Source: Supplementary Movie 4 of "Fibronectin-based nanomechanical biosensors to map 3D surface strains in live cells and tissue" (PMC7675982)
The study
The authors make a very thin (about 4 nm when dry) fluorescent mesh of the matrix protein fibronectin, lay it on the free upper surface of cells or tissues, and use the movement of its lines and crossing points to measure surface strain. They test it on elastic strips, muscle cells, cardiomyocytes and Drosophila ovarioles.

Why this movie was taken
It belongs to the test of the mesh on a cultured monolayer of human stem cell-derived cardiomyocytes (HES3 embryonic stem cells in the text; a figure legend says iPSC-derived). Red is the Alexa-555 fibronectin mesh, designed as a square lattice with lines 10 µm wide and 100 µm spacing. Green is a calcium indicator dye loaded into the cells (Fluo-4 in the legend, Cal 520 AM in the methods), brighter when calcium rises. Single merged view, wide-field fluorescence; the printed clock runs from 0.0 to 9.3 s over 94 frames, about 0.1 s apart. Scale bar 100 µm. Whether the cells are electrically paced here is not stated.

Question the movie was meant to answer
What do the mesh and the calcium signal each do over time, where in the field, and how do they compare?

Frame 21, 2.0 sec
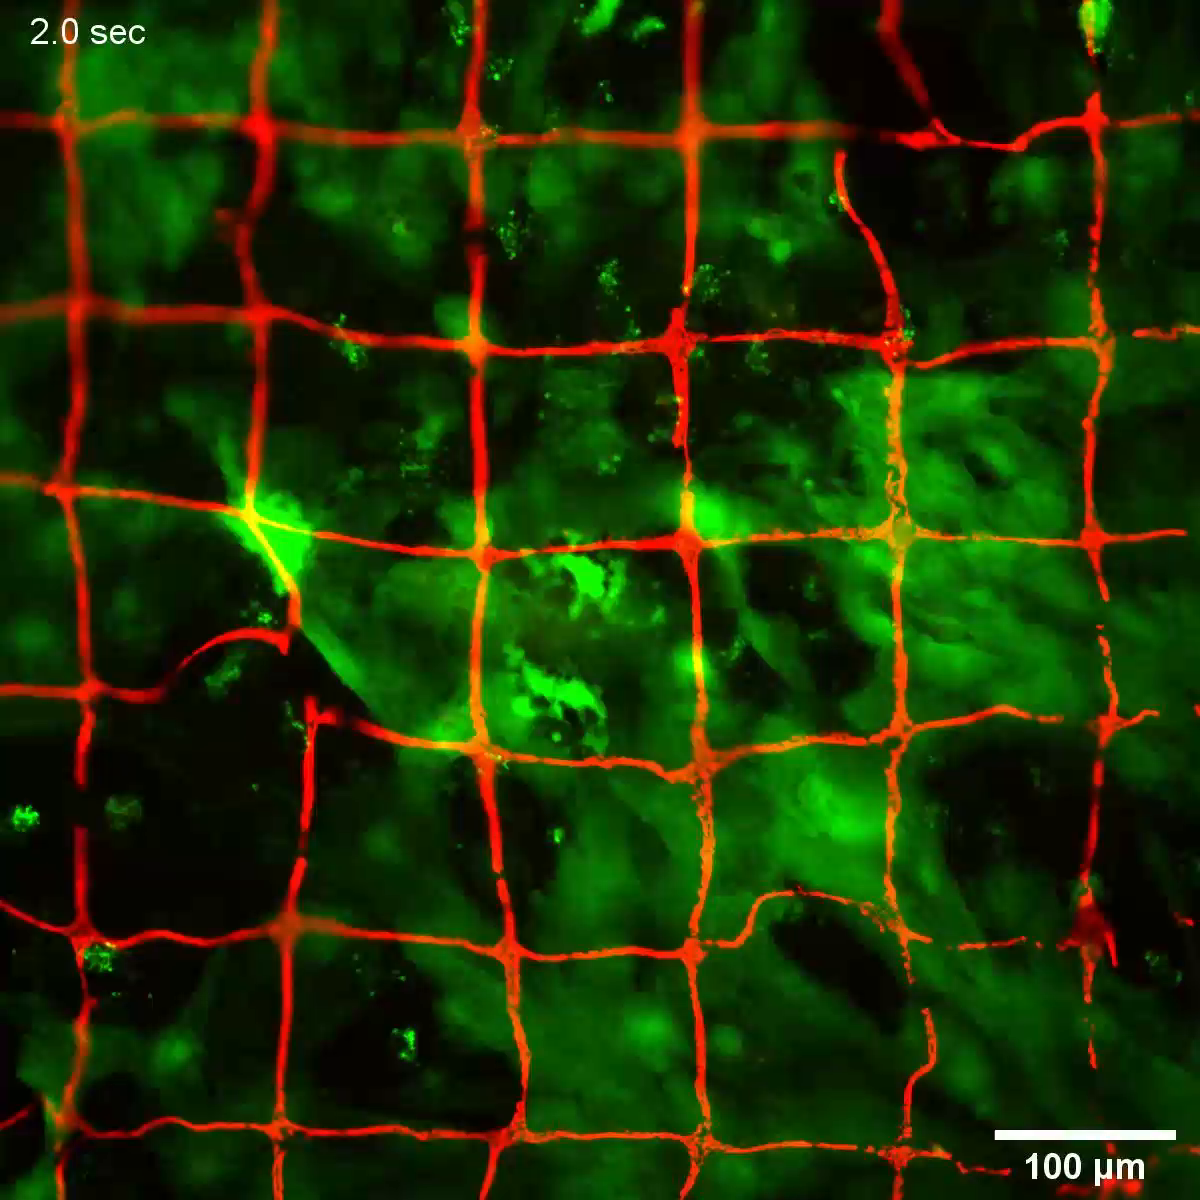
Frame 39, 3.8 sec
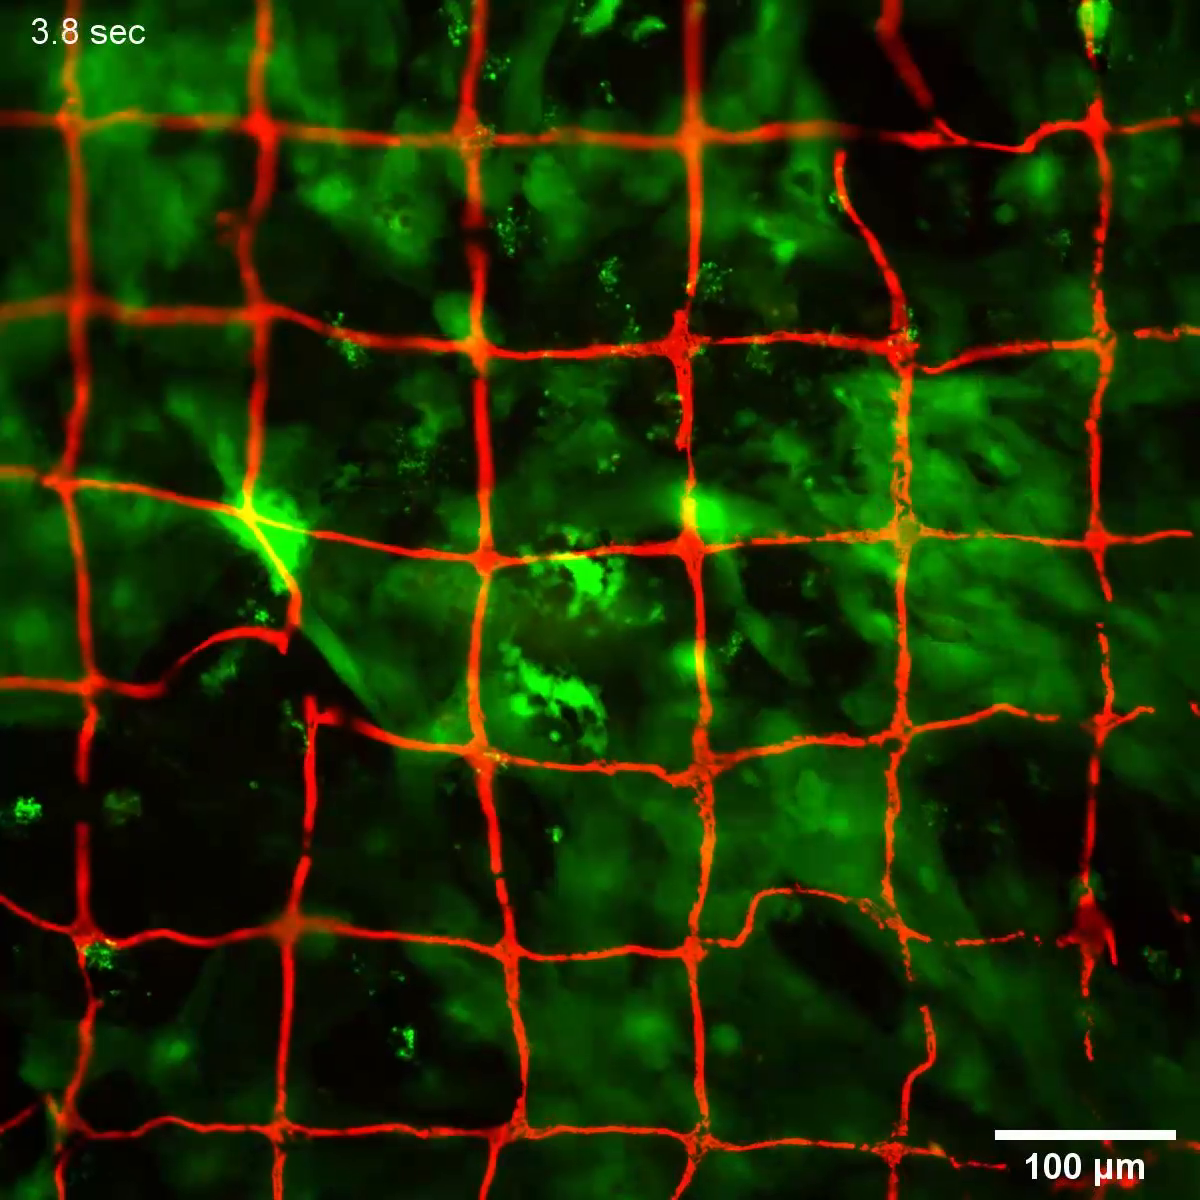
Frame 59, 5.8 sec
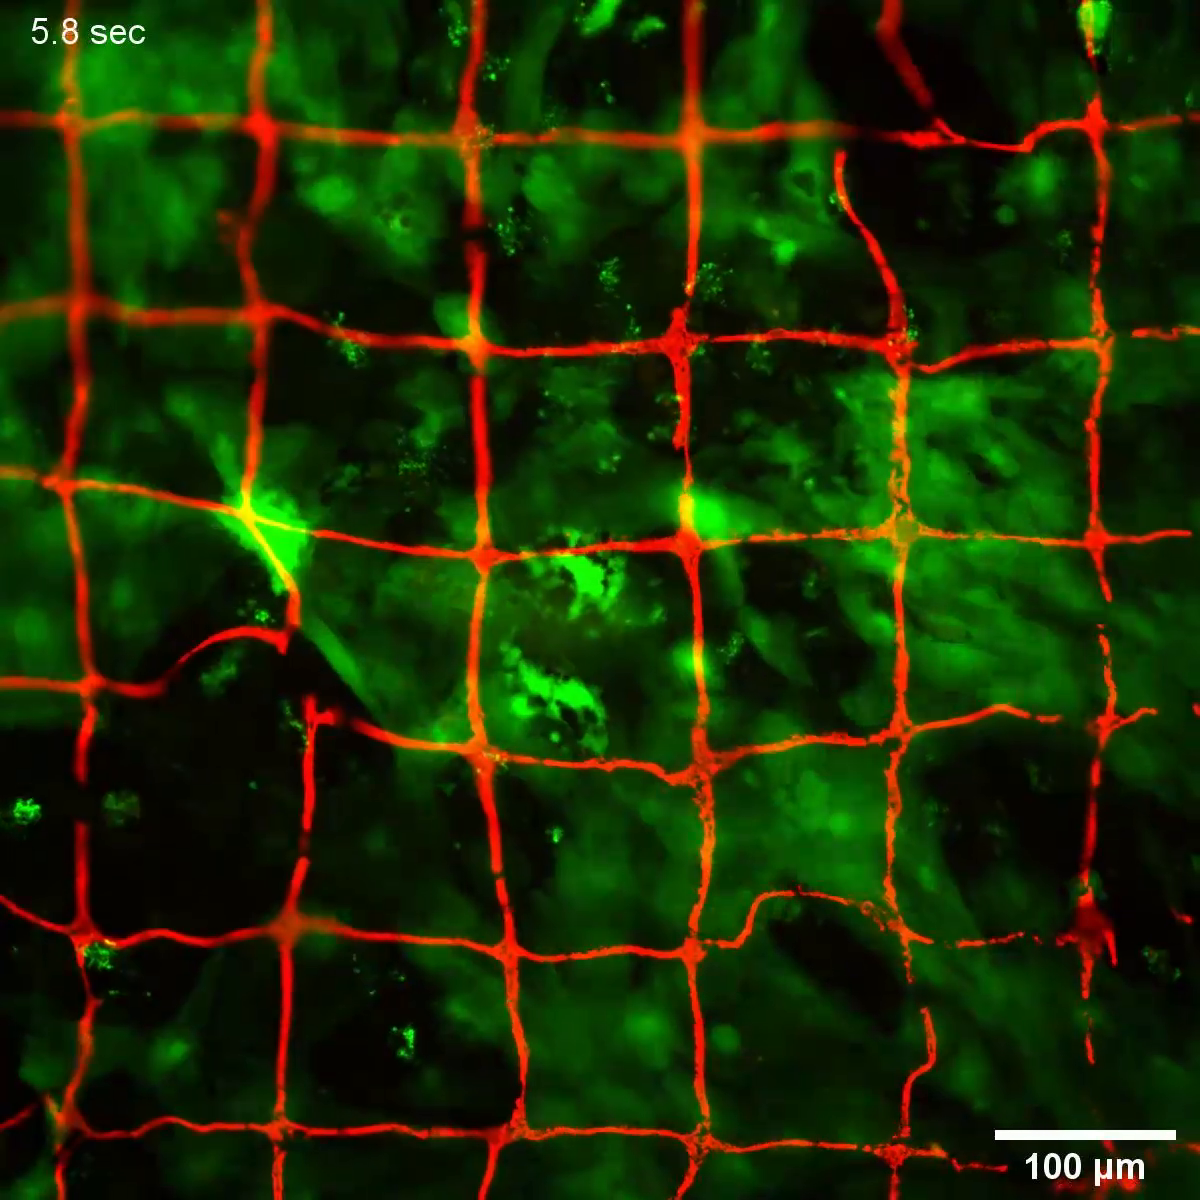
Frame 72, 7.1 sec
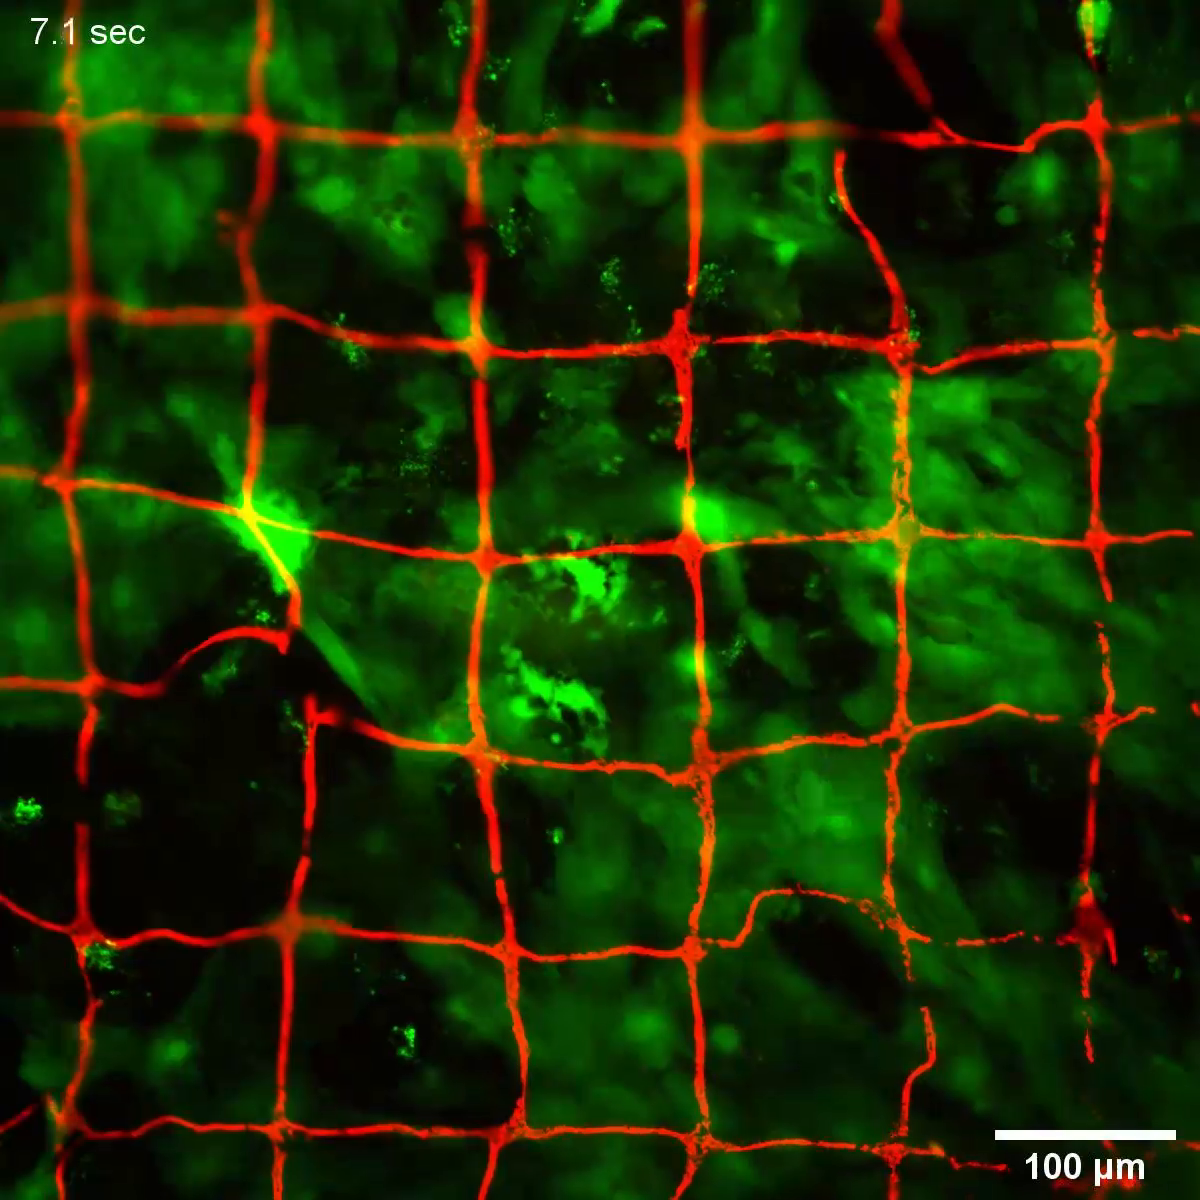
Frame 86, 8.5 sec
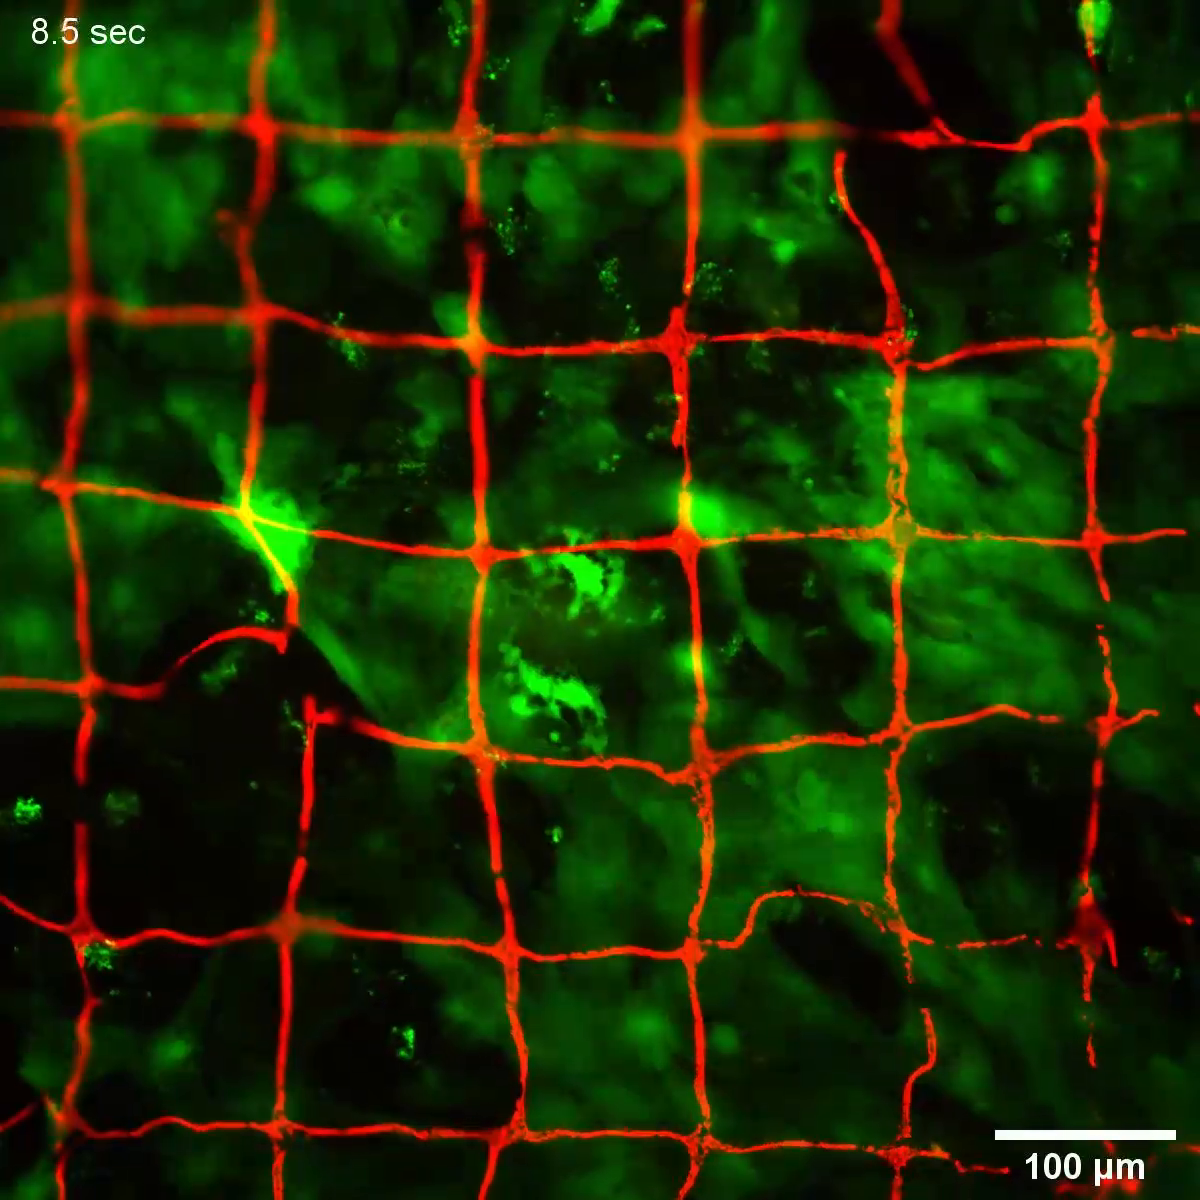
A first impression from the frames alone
Calcium activation jumps by about 0.1 s at the left instead of spreading smoothly. Seen: on each beat where the upstroke was sampled (for example 1.4-1.5, 3.4-3.5, 5.4-5.5, 8.0-8.2 s), the lower tissue is bright while the upper-left and left-hand cells are still at baseline; these light one or two frames later. Transient length is similar, so they start late rather than clear calcium more slowly. Established: well-coupled cardiomyocyte sheets would cross this distance much faster. Inference: a weak junction, a winding path around uncoupled tissue, or excitation entering from outside the field. The delay never lengthens or drops a beat, so conduction is slow but reliable 1:1.

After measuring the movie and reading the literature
Heartbeat signal detours around a block, arriving late
In one beating sheet of human stem cell-derived heart cells, the calcium signal reaches the cells on the left about a tenth of a second late on all 13 beats measured, with a timing pattern that suggests it goes round by the right and top of the field instead of crossing a narrow line beside a spindle-shaped cell.

In this one field of human stem cell-derived cardiomyocytes, everything beats at one rate but not at one time. The first reader saw the left and upper-left cells light a frame or more after the rest, and that is real. Folding 14 steady beats samples the cycle every 10 ms, and known synthetic delays were recovered to 2-3 ms. Left calcium rises about 120 ms after the centre in 13 of 13 fully sampled beats (106-148 ms, no drift). Transients there last about as long or slightly longer, so the cells start late.

The lag is abrupt only along one line. Beside the spindle-shaped cell, early and late tissue lie 16-27 um apart. Elsewhere timing is graded: bottom -45 ms, right +5, top right +20, top middle +49, upper left +75, left +81. Traces on the right and top fit one delayed transient rather than a blend of early and late, in 6 of 6 regions. The reader's 'jump instead of smooth spread' is half right: it spreads around and jumps across.

Which way does the beat reach the left? If it leaked through the line, cells far from the line should fire last; they do not (rank correlation -0.08 over 3181 bins). If it came round the top, cells far from the top route should fire last; they do (0.71, repeated in both halves, and ranked better in 60 of 60 bootstraps). Entry from the left edge is disfavoured, since times rise toward it. Entry over the top edge just outside the field is not excluded, because edge timings are mixed.

So a detour around a line of block, the reader's 'winding path', is the best reading. It is inferred from calcium. No voltage, staining, pacing or wider view exists, and mesh motion gave no usable order. Two slow steps (3-5 mm/s) within slow tissue (13-17 mm/s) are not explained by path length alone. Non-myocytes are known in these cultures, but their presence at the line is untested.

None of the four other movies opened has calcium, so repetition is untestable. The paper maps frequency and strain, not timing, and says all areas contract in synchrony. Calcium here is not simultaneous; contraction timing remains unmeasured.

Lines of block and detours are established in rat and HL1-6 sheets and, with patterned geometry, in human sheets. This is a clean new case of a known kind.

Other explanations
1. Slow direct crossing of a weak junction at the spindle (about 0.08). Predicts later firing farther from the seam: found -0.08 rank correlation. Bins beside the lower seam are 79-99 ms, not early. For: some seam bins are 51-60 ms, but mixing of early and late light there lowers t50.
2. Excitation entering from outside the field (about 0.17). Left edge: against, times rise toward the left edge (rank -0.65 with x). Top edge: not excluded. In columns 65-75 the top rows are later (41-46 ms) than rows 16-36 (19-27 ms), against top entry; but columns 45-55 run from 59 ms at the edge to 70 ms below, and columns 55-65 and 75-90 have isolated early readings at the edge beside masked bins, which favour it or are noise.
3. A separate pacemaker locked to the rest (about 0.03): constant lag in 13 of 13 beats argues against.
4. Artefact (about 0.02): see observation; rolling shutter may add a little to the top-bottom trend, readout setting not stated.

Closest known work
Passages of each opened, not the whole papers.
Nearest: PMC6438583, rat monolayers with many non-conducting cells: waves blocked at many sites, short delays, detours along narrow pathways. Same event; differs in species, high non-myocyte fraction, pacing and scale.
PMC6004038, HL1-6 cells, calcium maps: thin lines of block found as neighbours with large activation differences. Same signature; there they are cores of re-entry.
PMC6610482, human iPSC atrial-like sheets: delay and regional block with an engineered isthmus, at fast pacing.
PMC4585316, mouse stem cell-derived strands: 55 mm/s, heterogeneous, no block.
PMC3123623: two fibroblasts between myocytes give 11 ms delay.
PMC10920281: myofibroblasts make calcium-mapped propagation slow and irregular.
PMC4710702: regional calcium synchrony in iPSC-myocyte clusters.
Left as new: only this instance, a roughly 120 ms 1:1 lag across a line tens of micrometres wide in a spontaneously beating, unpatterned human sheet whose frequency map is uniform. Search covered open-access titles and abstracts only.

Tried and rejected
Frame-by-frame timing (100 ms) replaced by phase folding. Mesh motion as an independent timer: sign, direction and half-rise varied between windows with no usable order; it neither supports nor contradicts, and some left windows move 8-12 px. t50 in the bright spindle (-321 ms) and central debris is nonsense from low swing and motion and was not used. Mixture tests at single bins of the top step were split (shift better in 5 of 9) and several fits were non-physical. Two of 13 seam bins clearly, and one marginally, did not favour a mixture. Top-edge entry test was mixed. No timing map found in the paper.

